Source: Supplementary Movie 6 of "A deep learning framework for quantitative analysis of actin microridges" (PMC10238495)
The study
The authors film microridges, actin-rich ridges on the apical surface of outer epidermal (periderm) cells, in live zebrafish embryos at about 48 hpf. They segment them with a trained neural network and measure their shape and dynamics.

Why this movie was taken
It is a computed rendering, not a raw recording, of a small sub-region (X 10-15 µm, Y 10-14 µm and slightly beyond) of one cell's pattern. The fish are Tg(actb1:GFP-utrCH), in which GFP-utrophin marks F-actin; no perturbation is mentioned. Original images were confocal z-stacks, averaged along z. Both panels show the same ridges as surfaces whose height is fluorescence intensity, not measured height, although the Z axis is labelled µm. Left: colour scale 0 to 1, unlabelled, presumably scaled intensity. Right: colour is local Gaussian curvature K of that surface, -10 (blue) to 10 (red) µm⁻². White is outside the segmented ridges. The printed clock runs from 0.0 to 22.8 min, about 0.55 min per frame. The body region (yolk or flank) is not stated for this movie.

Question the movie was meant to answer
How are actin intensity and the local curvature of the intensity surface distributed within microridges, and do they change over time?

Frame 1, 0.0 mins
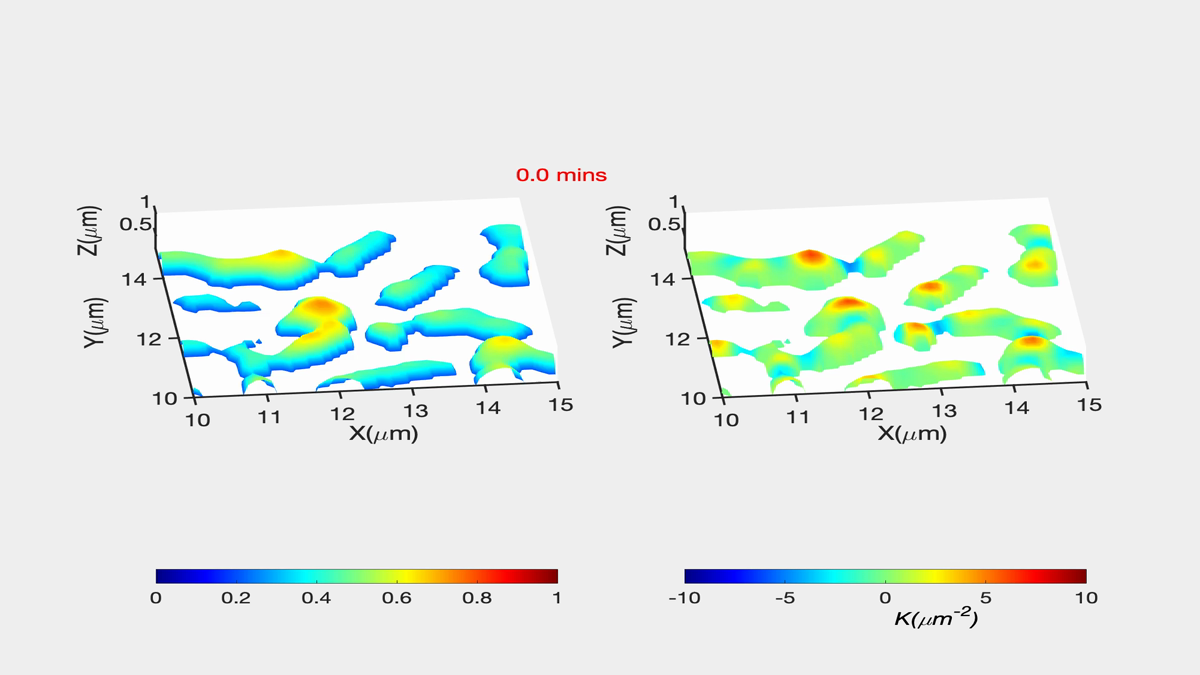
The apical surface of a periderm cell, the outermost layer of the embryo's skin, is folded into microridges: membrane ridges filled with F-actin, here reported by GFP-utrophin. In other work on zebrafish periderm, Arp2/3-branched actin supports these protrusions (PMC6704121), keratins stabilise them, and ridges assemble from small actin pegs that coalesce as actomyosin contracts the apical cortex (PMC7535935). Whether established ridges need myosin II is disputed: inhibiting it shortened ridges in one study (PMC4895443) but not in another (PMC4309568). Ridges help organise the skin's glycan coat. The movie asks whether actin is spread evenly along a ridge, and whether that distribution holds or is remodelled.

In the first frame shown, which need not be the first one filmed, this patch of cell carries short, mostly separate ridges, some bent or branched, and a few stubby pieces that could be pegs or fragments. F-actin is uneven: most ridges sit near 0.3-0.5 of the scale, while the bent central ridge and a stretch of the long upper ridge reach about 0.7. Strongly positive curvature marks several local actin peaks, as expected for domes, including peaks on dimmer ridges. The thin neck joining the long ridge to its shorter neighbour is dim with negative curvature, a saddle between two actin-richer segments. It could be a link forming or one breaking; a single frame cannot say. Because height is intensity, curvature describes actin distribution, not membrane shape.

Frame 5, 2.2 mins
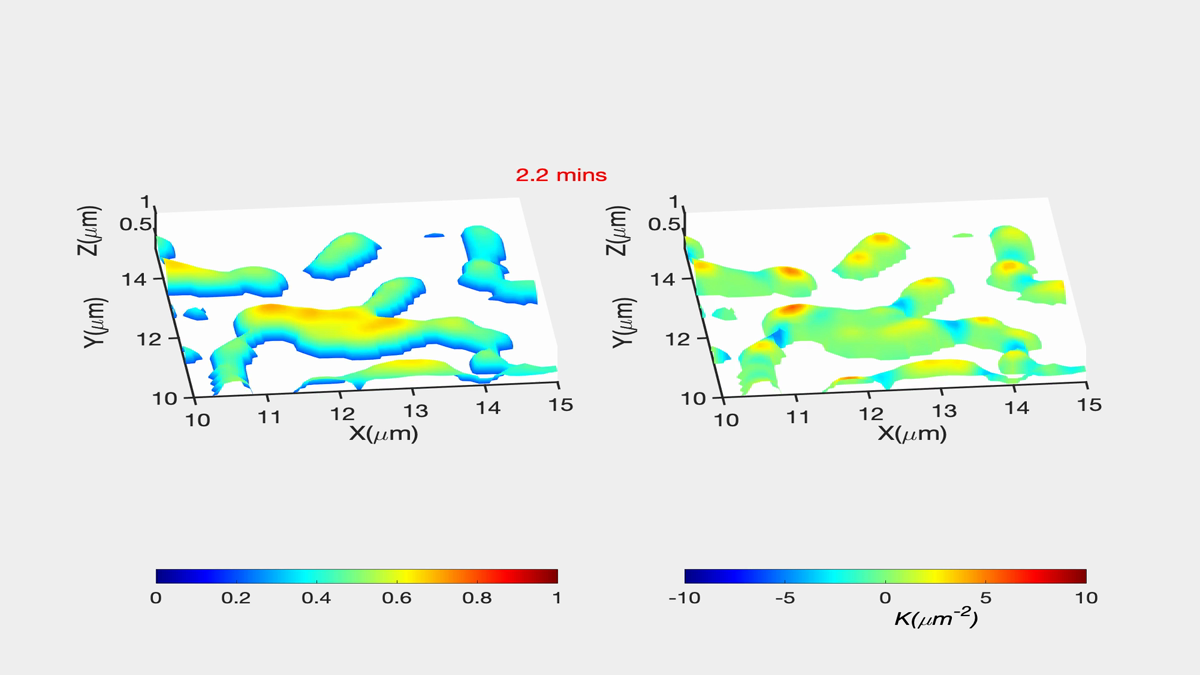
Actin surges briefly in individual ridges while the ridges swap partners, all within a couple of minutes. At 0.6 minutes the long upper ridge climbs from about 0.7 to above 0.9 in two strongly positive peaks with a deep negative saddle between them, then falls to about 0.6 by 1.1. The signal of the whole cell changes far less, so this pulse is local, probably fast actin assembly and disassembly. At 1.7 minutes a second hotspot, above 0.8, appears on the central ridge.

The dim neck noted in the first frame has gone, and the two segments remain apart, so that link was breaking. Meanwhile the bent central ridge joins the ridge beside it, separates briefly, and by 2.2 minutes is joined again. It has also connected to the diagonal ridge and the peg-like piece below, forming one branched, actin-rich structure at about 0.6-0.7.

Actin is now more even along this fused body, so its curvature lies near zero, with a strong peak at one end and negative saddles at several junctions. The new links are therefore actin-poorer than the segments they join. Cortical contraction may bring ridges together while branched actin fills or abandons the bridges. Weak bridges crossing the segmentation threshold could also mimic fusion and fission, particularly for the link that came and went.

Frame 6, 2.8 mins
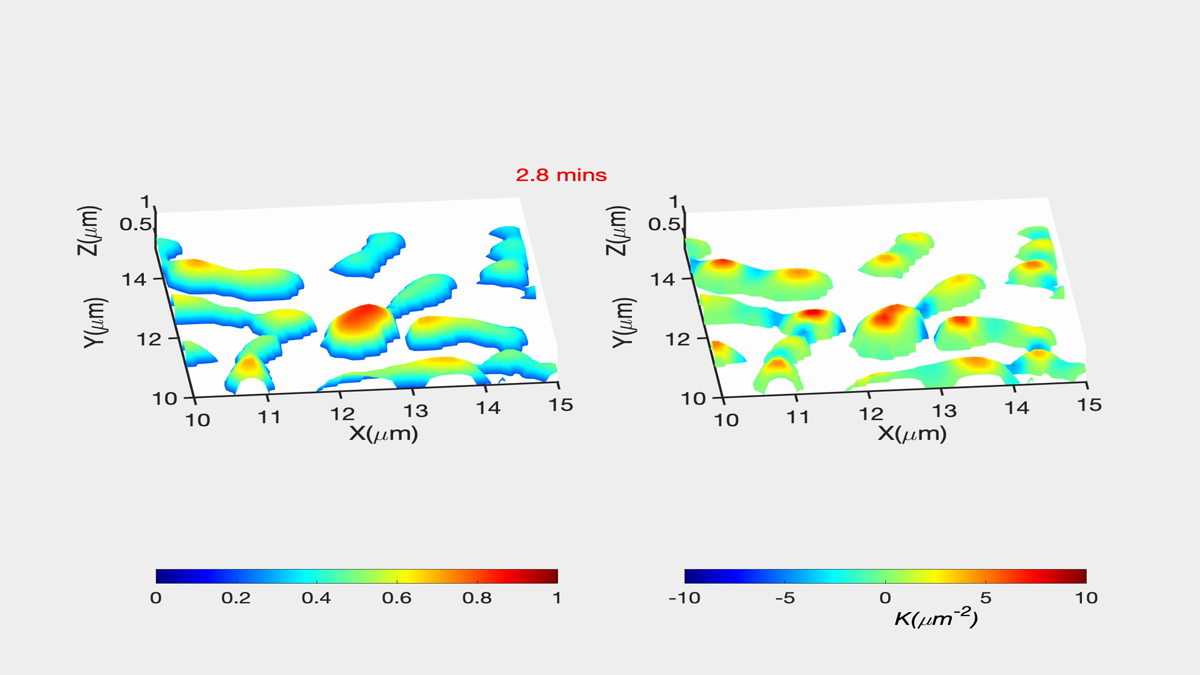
The fused ridge has come apart within about half a minute, so that union was short-lived. Its central part is now a compact mound where F-actin has risen from about 0.7 to 0.85, with a strongly positive curvature peak. Gaps have opened on both sides, leaving one segment toward the diagonal's far side as a separate ridge. The other segment now continues into a ridge reaching the edge of the patch, so partners have been exchanged again; that ridge lay mostly just outside the patch before.

The diagonal ridge stays attached to the mound through a thin, actin-poor saddle of about 0.3. The peg-like piece has gained actin, to about 0.7, but its link is also weak.

Actin loss at the gaps alongside enrichment in the middle suggests contraction gathering filaments inward, or local turnover plus new assembly; intensity alone cannot separate these. The cell as a whole dims by about a tenth as the mound brightens, so focus does not explain the mound. The whole ridge pattern also shifts by about 0.4 µm, which moves ridges across the patch border and exaggerates the rearrangement there.

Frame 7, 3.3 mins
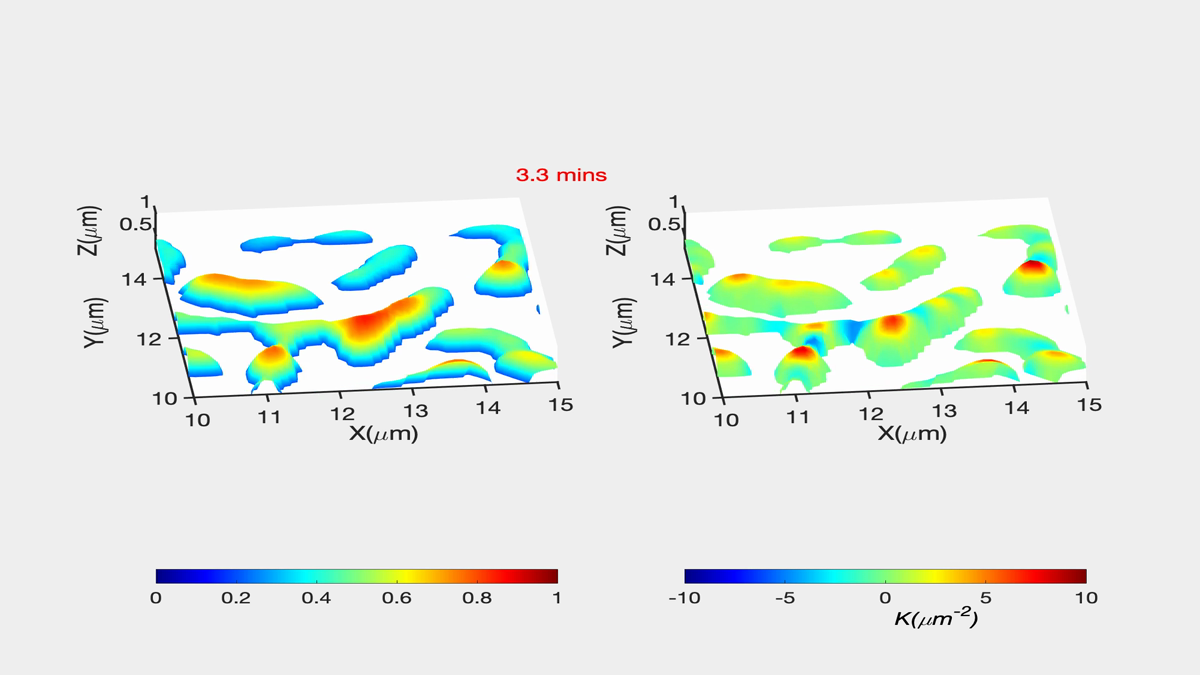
The central mound has regained its partner within about half a minute, so the break on that side was as brief as the union before it. A bridge at roughly 0.5-0.6 now spans the gap, well above the dim ridge margins, which makes threshold flicker alone less likely. It remains actin-poorer than the mound, with strongly negative curvature at the junction.

The diagonal ridge has fused more fully: F-actin near 0.7-0.8 now extends from the mound along it, and their saddle, which was near 0.3, has filled to about 0.6 and largely flattened. Actin filling the junction, by new assembly or by filaments spreading from the mound, would explain this. The peg-like piece has brightened slightly and kept its weak link. On the mound's other side, the detached ridge stays separate and has dimmed to about 0.5.

The faint two-part ridge now visible at the far edge is probably not newly assembled: in a wider view of the same cell a ridge already lay just beyond this border, and the pattern has shifted about 0.3 µm, bringing it into the patch. Ridge shifts differ slightly in direction, so uniform drift cannot explain everything.

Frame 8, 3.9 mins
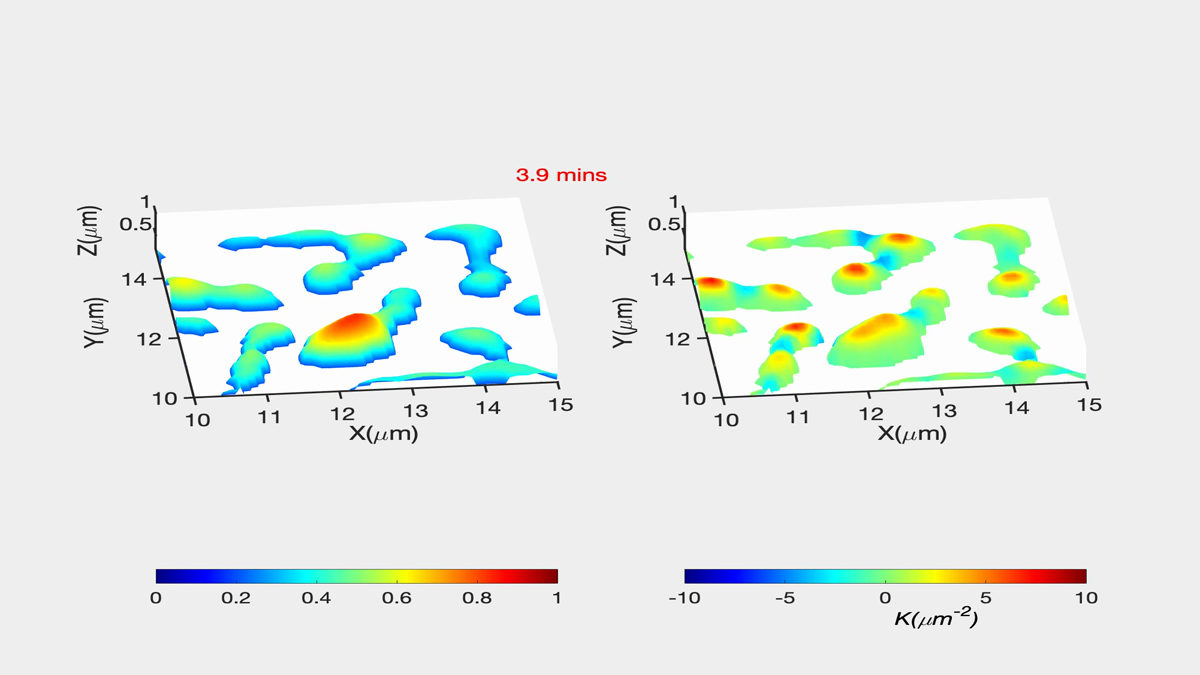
The central mound has separated from its bridged partner again within about half a minute, and actin has drained from the diagonal ridge, so its fuller fusion did not last. The mound still holds F-actin near 0.85-0.9, but the diagonal's far part has fallen to about 0.4-0.5 behind a renewed negative saddle. The mound's curvature peak is now broader and lower, so its actin is spread along a longer crest. The former partner has also split, leaving a stub at the patch edge and a piece still linked to the peg, which has dimmed to about 0.5.

Elsewhere, the faint far-edge ridge has persisted and joined the previously detached ridge, now pinched into two lobes, each with its own actin peak. Ridges may therefore redivide into peg-like units as links weaken, probably through local actin turnover under uneven cortical tension. Widespread dimming and a partly shared shift could reflect focus and drift, but neither readily explains this new junction.

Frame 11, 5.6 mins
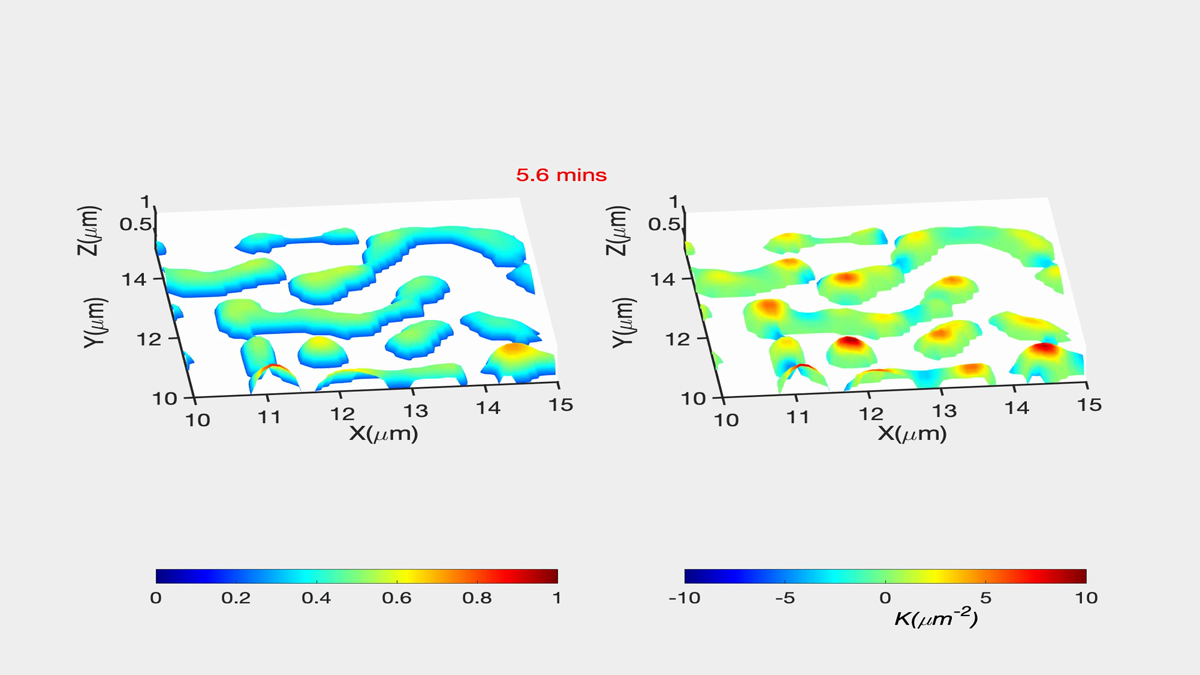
F-actin enrichment is transient and moves around the cortex, while ridges keep exchanging partners. The central mound falls from about 0.9 to 0.6 by 4.4 minutes, as a far-side ridge reaches about 0.9 and joins its long neighbour. The central body then recovers to nearly 0.8 and extends into a longer ridge at 5.0 minutes, while the far-side hotspot stays near 0.9. Fast local assembly and disassembly, perhaps with contraction gathering filaments, probably underlies these opposite changes, which focus cannot produce.

The 5.6-minute frame does not continue this sequence. Across the whole cell, not only this patch, its ridge pattern matches the 5.0-minute pattern far less well than neighbouring frames match each other, even after correcting for drift. The frame is evidently out of filming order, so the missing hotspots and different ridges should not be read as half a minute of remodelling.

Taken alone, this frame still informs about curvature. Its elongated ridges, at about 0.4-0.55, have near-zero curvature along much of their crests, while a compact peg of only about 0.6-0.7 has a strong positive peak. Curvature thus reports how locally actin is concentrated, not simply how much is present.

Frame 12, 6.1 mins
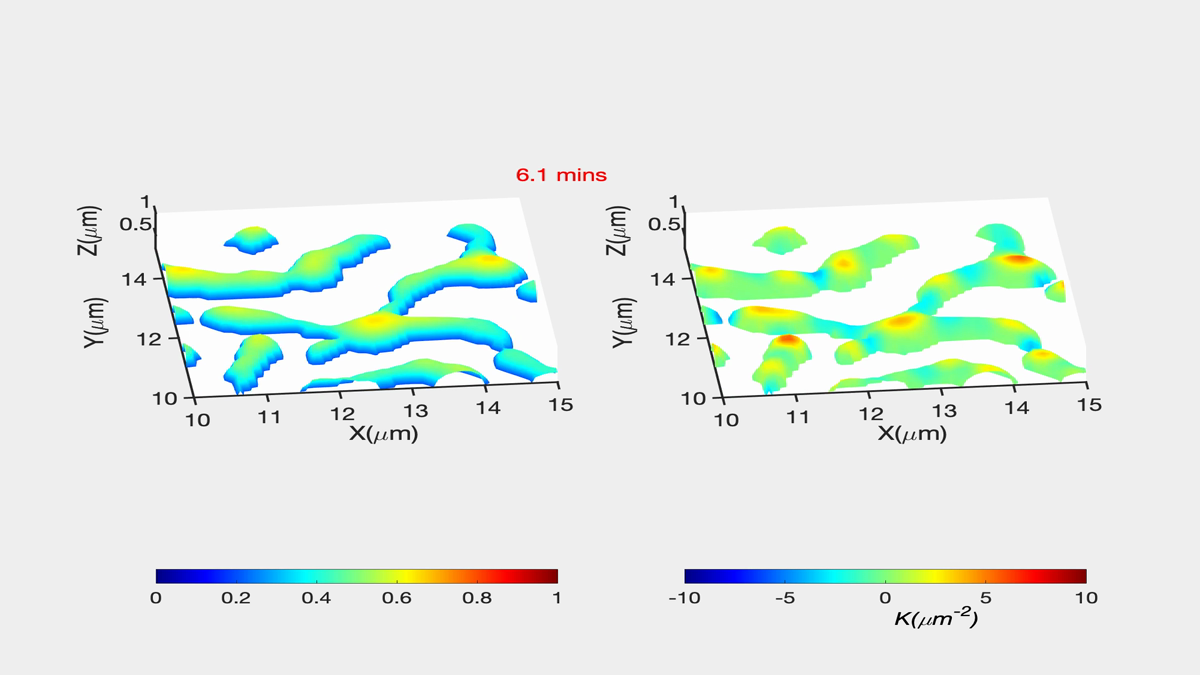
The ridge pattern here carries on directly from that at 5.0 minutes, so the different layout printed between them was not a stage in this change. Over the half-minute step from 5.0, the cell loses both of its actin hotspots: the far-side peak falls from about 0.9 to 0.6 and the central one from about 0.8 to 0.65-0.7. The signal of the whole cell hardly changes, so focus is not the cause and local disassembly, or spreading of filaments, is likely. Both ridges remain in place, so the ridge outlasts its enrichment.

As the peaks subside the microridges link up. The central ridge, already continuous with the ridge toward one side at 5.0, gains weak necks of about 0.4 to the ridge on its other side and to the diagonal ridge beyond it, with a short side arm. F-actin still peaks beside the diagonal neck with positive curvature, while the necks are actin-poor saddles. Filaments leaving the peaks could help fill these joins, but new assembly would look the same, and necks this dim lie close enough to the segmentation limit that the fusions are provisional.

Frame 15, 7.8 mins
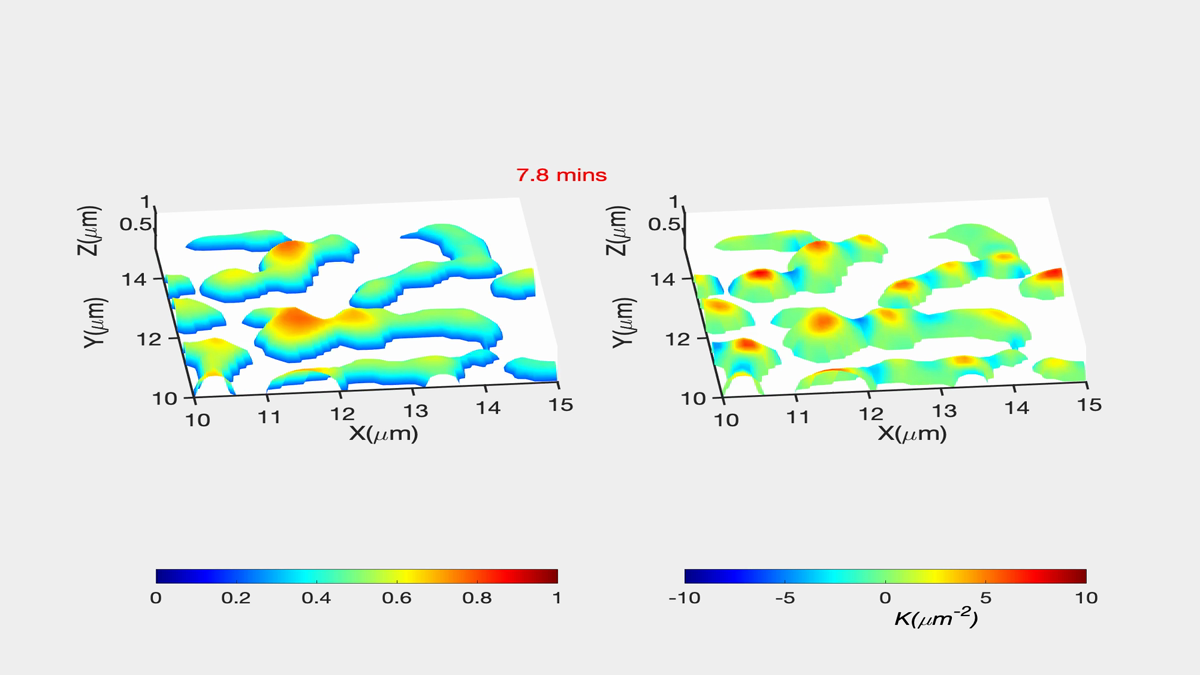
The central ridge passes through a brief pulse of F-actin, set within a dip and rebound of the whole cell's signal, after which long ridges divide again. By 6.7 minutes actin dims almost everywhere, and the entire cell loses about a sixth of its signal; by 7.2 it regains about a quarter. That shared change could be focus, averaging through depth or a cell-wide actin change. The central ridge, however, rises from about 0.55 to 0.95, far more than the cell as a whole, while the ridge beyond stays near 0.4-0.5, so a local pulse rides on top.

By 7.8 minutes the strongest peak has fallen to about 0.7, leaving a 0.75-0.8 mound beside it across a negative saddle. The central ridge has lost its partner toward the patch edge, and the upper ridge has retreated into a two-lobed body peaking near 0.8. Contraction gathering actin into mounds while intervening links lose filaments would fit.

The provisional neck to the diagonal ridge is gone at 6.7, back at about 0.4 at 7.2 and gone again at 7.8: it flickers with the dim signal rather than maturing. The ridge beyond now carries several modest curvature peaks at only about 0.5, so actin is beaded even along dim ridges.

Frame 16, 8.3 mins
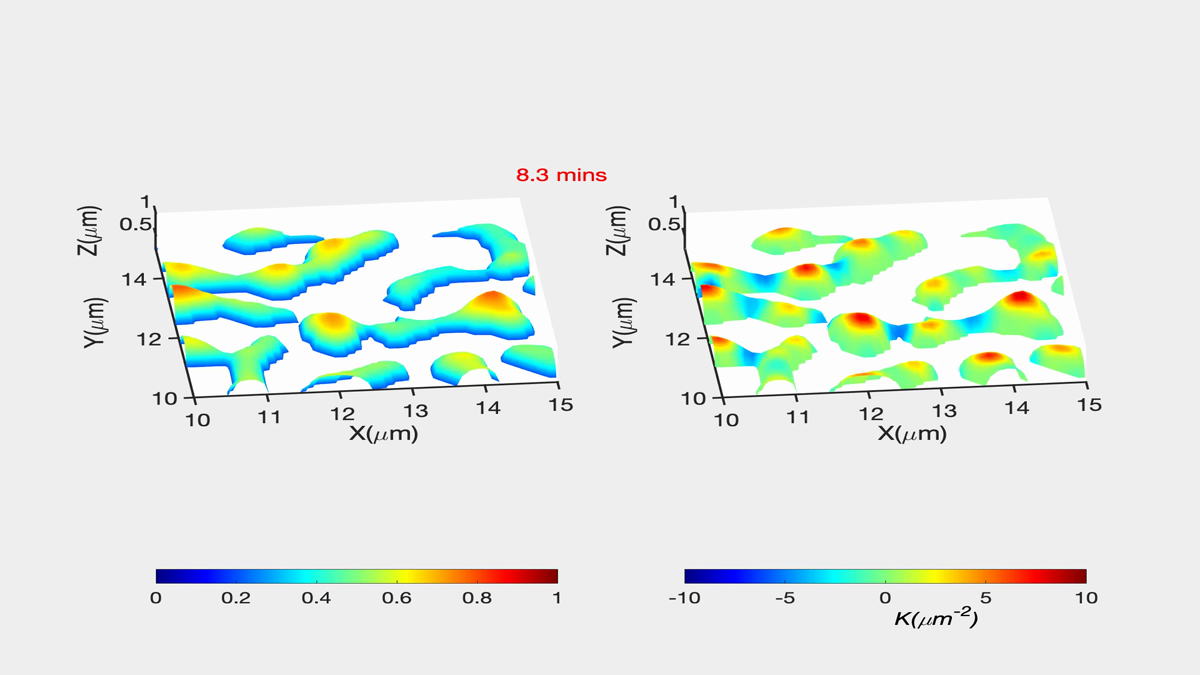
F-actin shifts between sites along a ridge while the ridge stays in place as a recognisable body. On the central ridge, the leading mound holds near 0.7, but its neighbour drops from about 0.7 to 0.5 and the junction thins to a strongly negative saddle. At the opposite end, previously about 0.5, a new peak reaches nearly 0.8. The weakening link noted at 7.8 minutes has narrowed further but not broken. Loss in one stretch alongside gain in another argues against focus change and fits local turnover, probably with contraction gathering filaments.

The upper ridge has rejoined the edge fragment through a dim bridge, so its retreat was brief, and its two lobes now have similar actin, near 0.7. The ridge along the near edge has apparently split, leaving a peg-like piece.

The whole ridge pattern also moves the same way by roughly 0.4 µm. That carried the bright edge peak into view, though it brightened too, from about 0.65 just outside the patch to 0.8.

